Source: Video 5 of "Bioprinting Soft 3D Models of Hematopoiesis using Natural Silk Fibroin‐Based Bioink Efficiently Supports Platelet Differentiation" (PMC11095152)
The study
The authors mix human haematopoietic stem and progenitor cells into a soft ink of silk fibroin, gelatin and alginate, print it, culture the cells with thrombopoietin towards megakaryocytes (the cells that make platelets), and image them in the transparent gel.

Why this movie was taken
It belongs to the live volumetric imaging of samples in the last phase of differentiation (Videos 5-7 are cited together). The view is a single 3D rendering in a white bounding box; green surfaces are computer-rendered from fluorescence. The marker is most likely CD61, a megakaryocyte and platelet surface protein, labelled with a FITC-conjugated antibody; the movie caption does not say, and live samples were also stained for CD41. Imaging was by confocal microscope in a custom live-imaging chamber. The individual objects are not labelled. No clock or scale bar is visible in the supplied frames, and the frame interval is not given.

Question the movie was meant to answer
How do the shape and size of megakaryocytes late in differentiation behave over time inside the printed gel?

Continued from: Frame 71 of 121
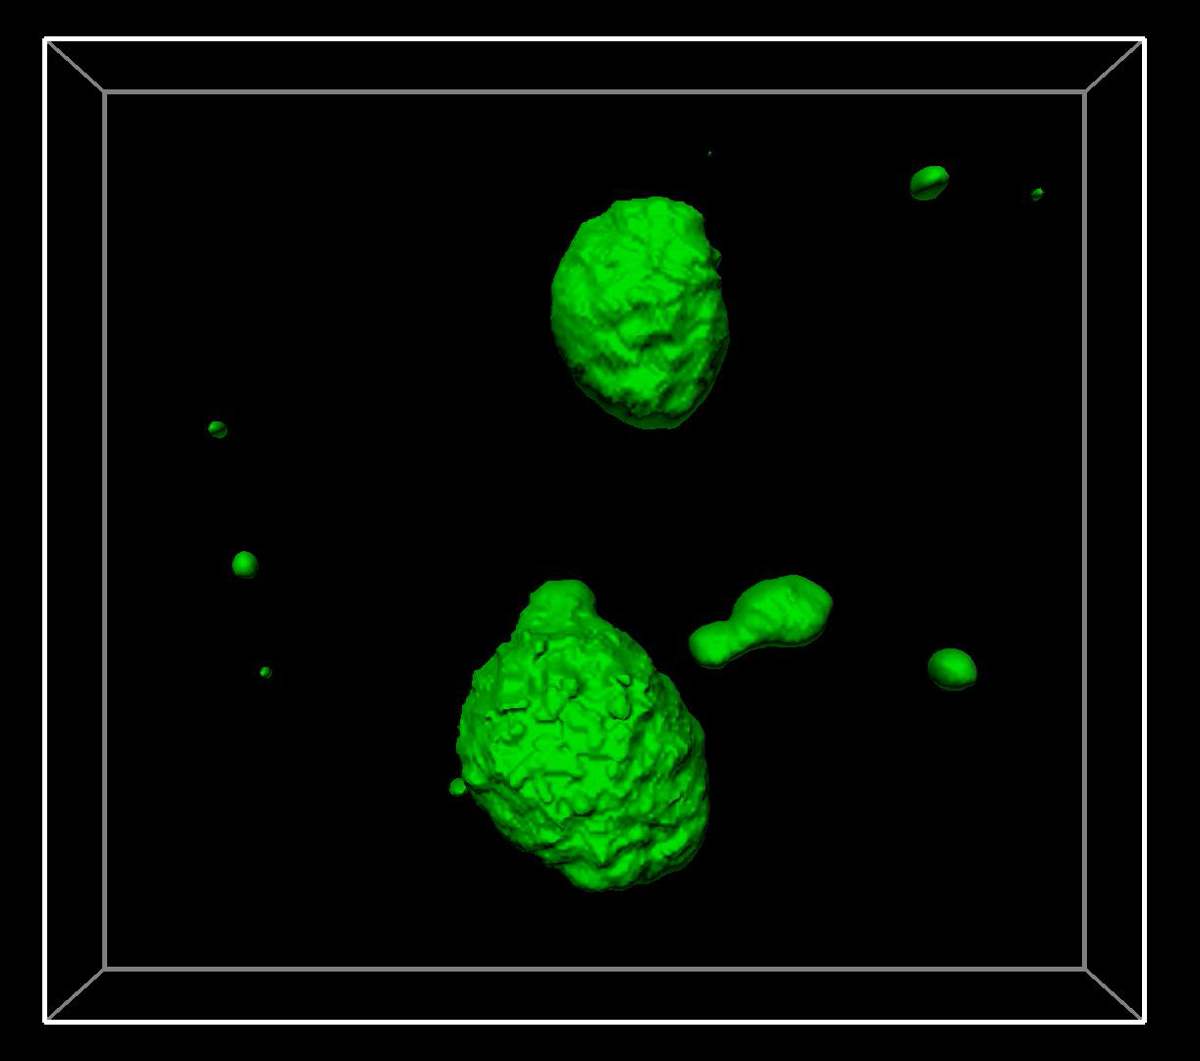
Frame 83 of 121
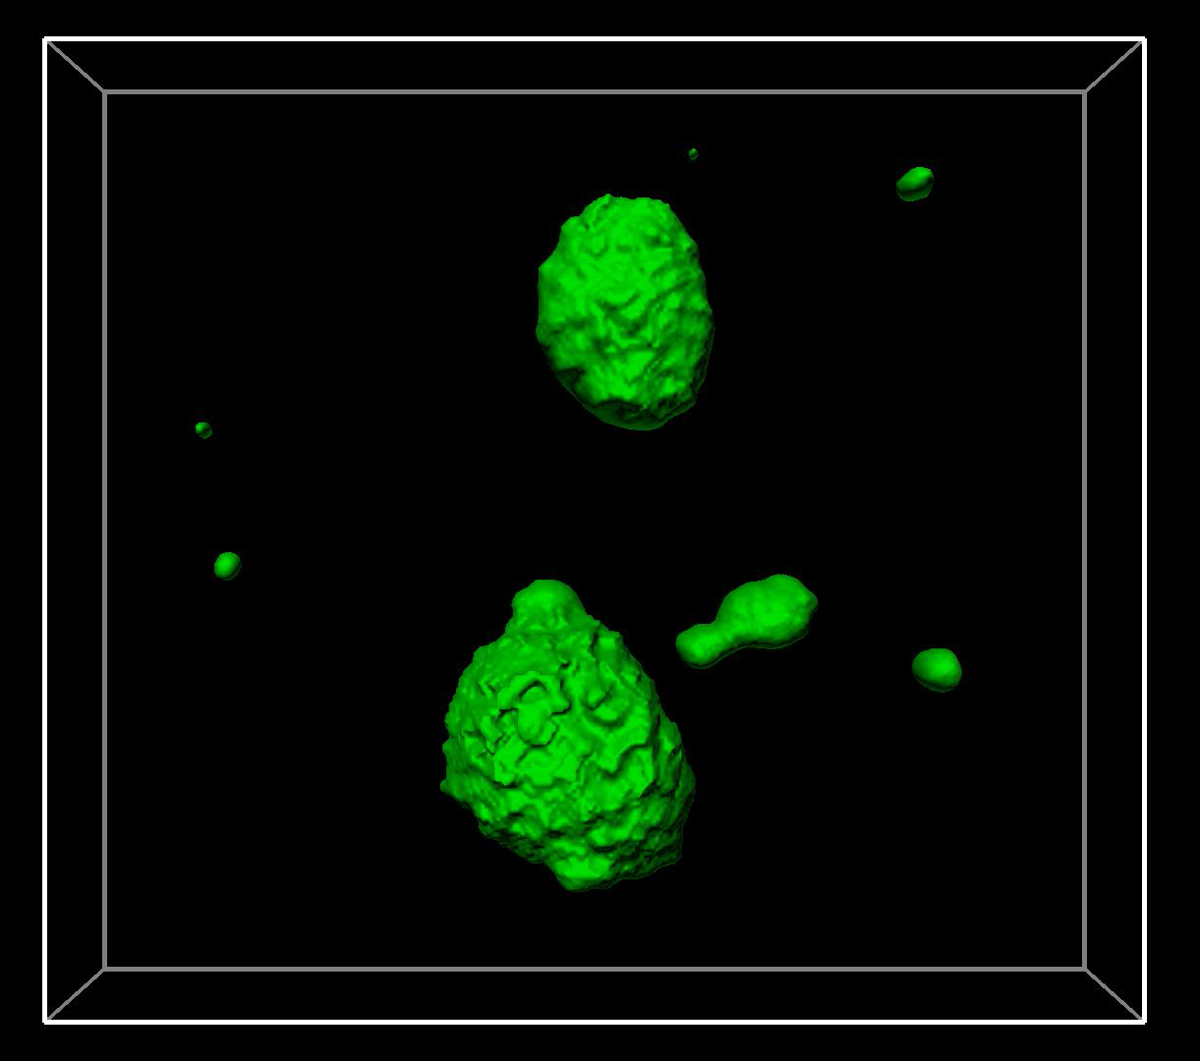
Both megakaryocytes are in a quiet phase: they hold their large-scale form, and neither extends a new process. The larger cell's knob keeps its height and blunt outline, wavering only slightly at its neck. A knob this stable is less like a bleb, which usually retracts quickly, and may be a cortex-supported protrusion or a stalled process. The smaller cell stays a compact oval, so its earlier withdrawal has lasted.

The dumbbell fragment also keeps its unequal ends, its waist and its gap from the parent. In other work, barbell-shaped proplatelets divide with help from microtubules and fluid shear; this waist does not narrow, and still gel probably provides little shear. Cells, fragment and distant bodies shift sideways together late on, which is sample or imaging drift rather than migration.

A tiny bead beside the larger cell's flank, opposite the fragment, persists until it is replaced by a small corner there. It may be a small bud that was reabsorbed, but its connection to the cell is unresolved.

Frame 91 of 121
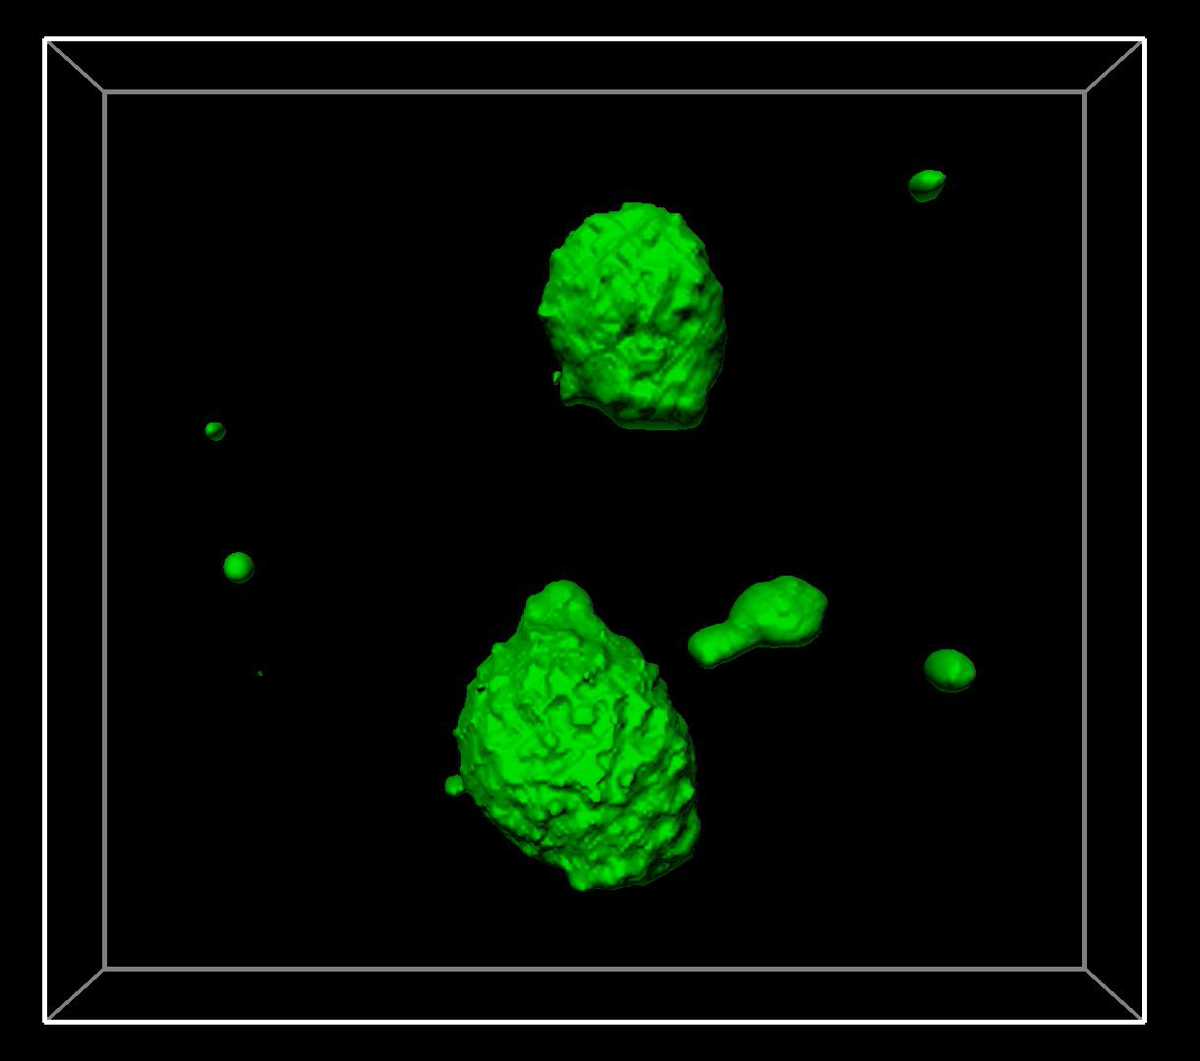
The smaller megakaryocyte starts to remodel the end facing its neighbour, the pole that stayed still while its far end protruded and withdrew. That end stays rounded or gently tapered for most of the interval, grows blunter with a small corner, then in the last step becomes broad and squared, with a second corner and a shallow indentation beside it. Active deformation is therefore probably not fixed to one pole: a new weak spot in the cortex, or local contraction drawing the membrane in between the corners, could do this. A tilt in depth could add to it, and one frame cannot show whether it lasts. The speck beside the new corner has just appeared, so it is not evidence of release.

The larger cell keeps its knob, and the dumbbell fragment neither divides nor narrows at its waist. The bead on the larger cell's flank reappears at the same site, so my suggestion that it was reabsorbed looks wrong; it is more likely a persistent small bud or an adherent particle.

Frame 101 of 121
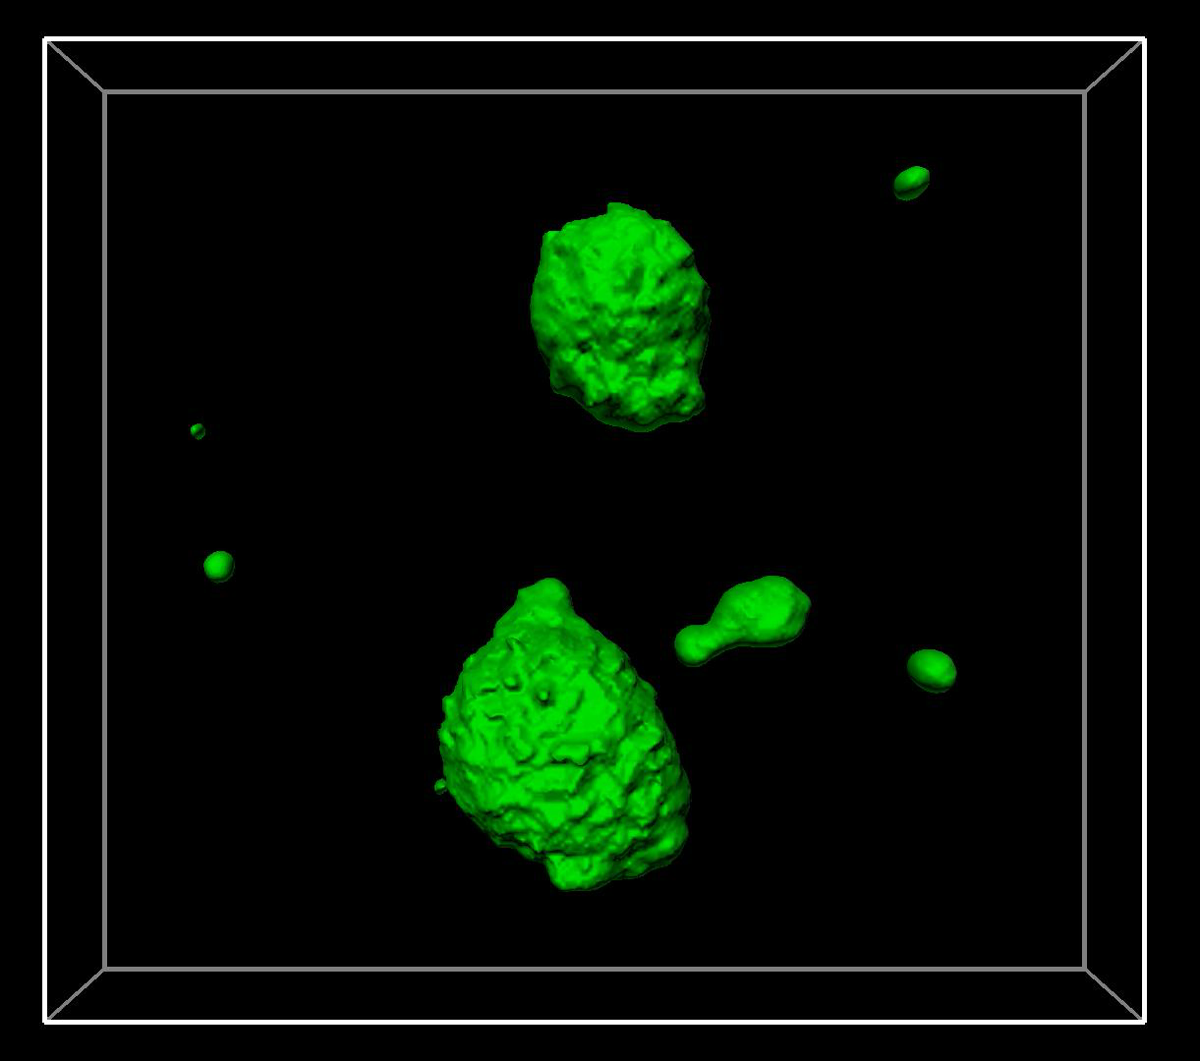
The smaller megakaryocyte keeps the region around the pole facing its neighbour active, through repeated short-lived protrusions. The squared end does not last. At the corner where a speck sat, a slender finger about a fifth of the cell's length shoots out in the first step, while the flank beyond it bulges. It shortens to a club on a thin neck, then is gone one frame later. Smaller clubs form at the same corner twice more, each withdrawn within about two frames. A blunt corner comes and goes opposite, before the end becomes rounder with one blunt corner left. Recurrence at one site suggests a locally weak or active cortex. Blebs on membrane tethers, actin-driven protrusions or aborted proplatelets could all look like this, and the surface marker cannot separate them. The speck may have been the tip of such a process, its neck too thin to render. No released particle is visible afterwards.

The larger cell keeps its knob and flank bead. The dumbbell fragment stays whole, and its smaller end looks rounder with a sharper waist in the last view. That could be early constriction or membrane relaxation, but the change is slight and the halves remain joined.

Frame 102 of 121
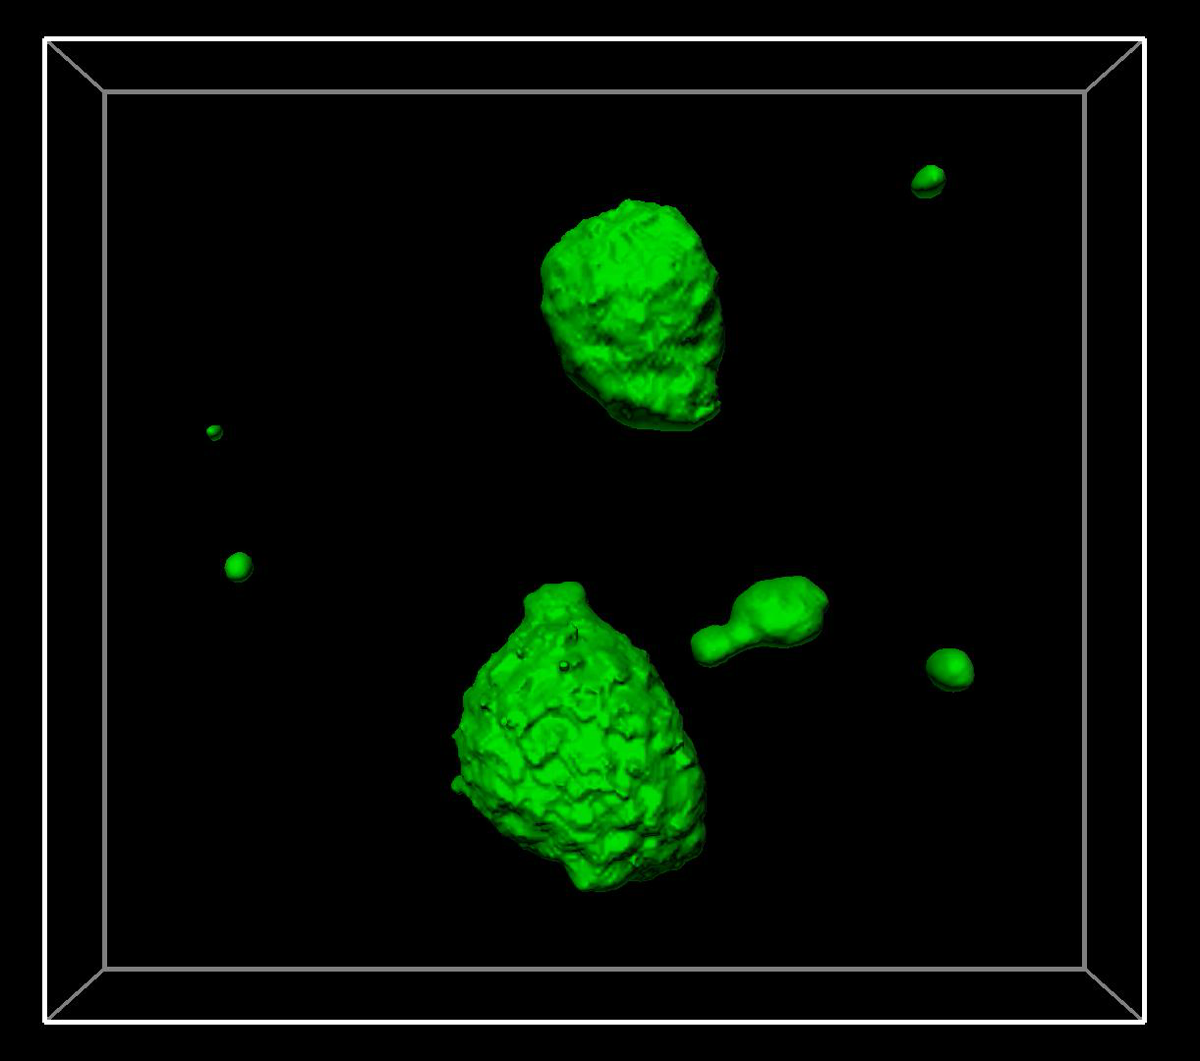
The two megakaryocytes adjust only their surfaces in this single step, and neither extends a shaft or releases a piece. Cells, fragment and isolated bodies all shift the same way by a similar distance, so this is sample or stage drift, not migration.

The larger cell's knob becomes broader and flat-topped above a slightly clearer neck, but it gains no length. Cortical tension or a small local membrane rearrangement could do this, and one frame cannot separate either from flicker. The bead on its flank moves with the cell and now looks joined to it, favouring a bud or a firmly adherent particle over a free one.

The smaller cell loses a side corner near the pole facing its neighbour and tapers more smoothly to the remaining blunt corner, in keeping with short-lived protrusions there.

The dumbbell fragment keeps both ends joined, and its waist does not narrow further, so the hint of early constriction gains no support.

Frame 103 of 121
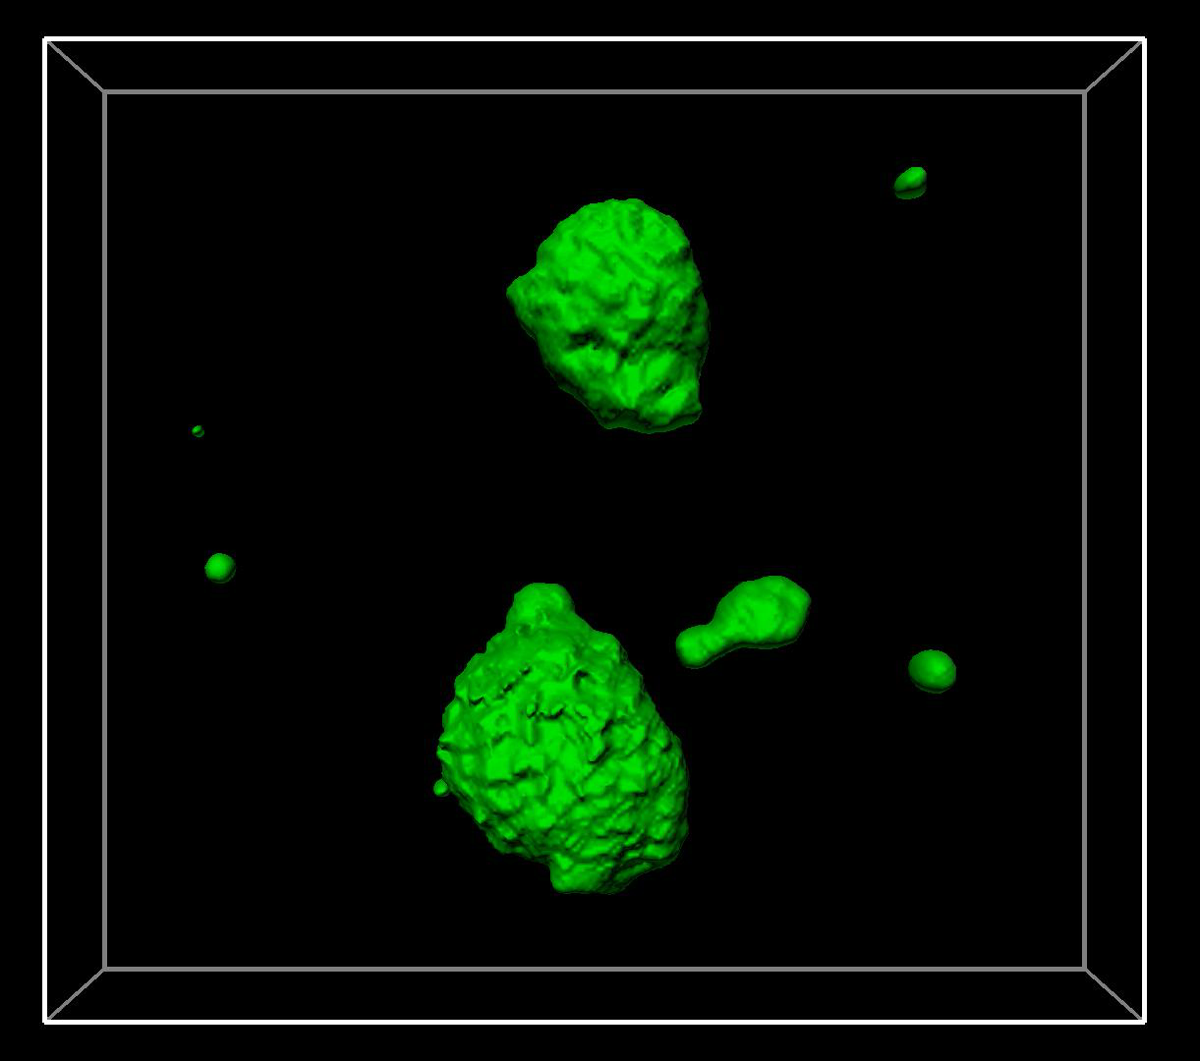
The smaller megakaryocyte pushes out a blunt, tapering lobe from its flank, on the side away from the dumbbell fragment, where the edge was smoothly rounded one frame earlier. The lobe projects beyond the sideways drift shared by every body, so the cell itself has deformed. It sits between the two poles active earlier, which supports the idea that much of the cortex can give way or protrude. The shoulder just above draws in, so contraction there may have driven the bulge, as in blebbing; actin-driven protrusion or a small rotation would look similar. Its broad base and lack of a shaft argue against calling it a proplatelet, and one frame cannot show whether it lasts.

The larger cell's knob is rounded again, so its flat top was probably flicker. Its flank bead again looks nearly separate, leaving its attachment unresolved. The fragment's waist looks smoother, not tighter, which further weakens the case for division.

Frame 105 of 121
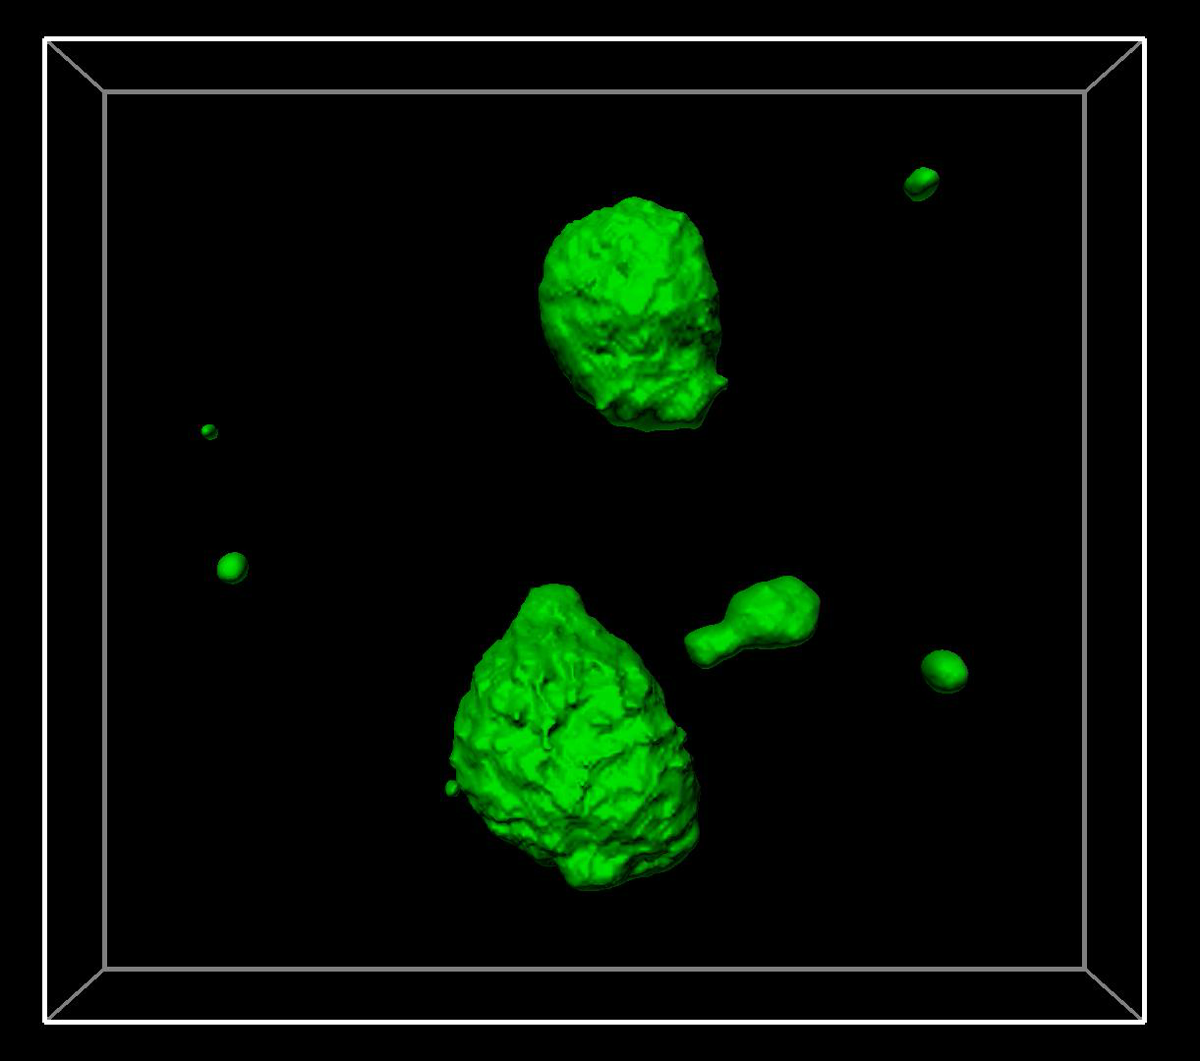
The smaller megakaryocyte takes back its flank lobe within two frames. The lobe first sinks into a broad, low shoulder, then the edge becomes smoothly rounded. Such a short life fits a bleb re-covered by actomyosin cortex and pulled in, and argues against an early proplatelet, though rotation could also hide a small lobe. Meanwhile, a tiny rounded bud emerges beside the blunt corner at the pole facing its neighbour, on the fragment's side, then sharpens to a point while staying attached. Small protrusions thus still recur near that pole, perhaps where the cortex is weakest.

The larger cell's knob loses its distinct neck as the shoulders beside it slope more evenly, so that end becomes a blunt cone. Membrane may be spreading across the neck under cortical tension, but the knob gains no length, which weakens the idea of a second proplatelet starting there.

The fragment's waist wavers without tightening, and nothing is released. All bodies now shift together back the other way, so this shared movement is sample or stage jitter.

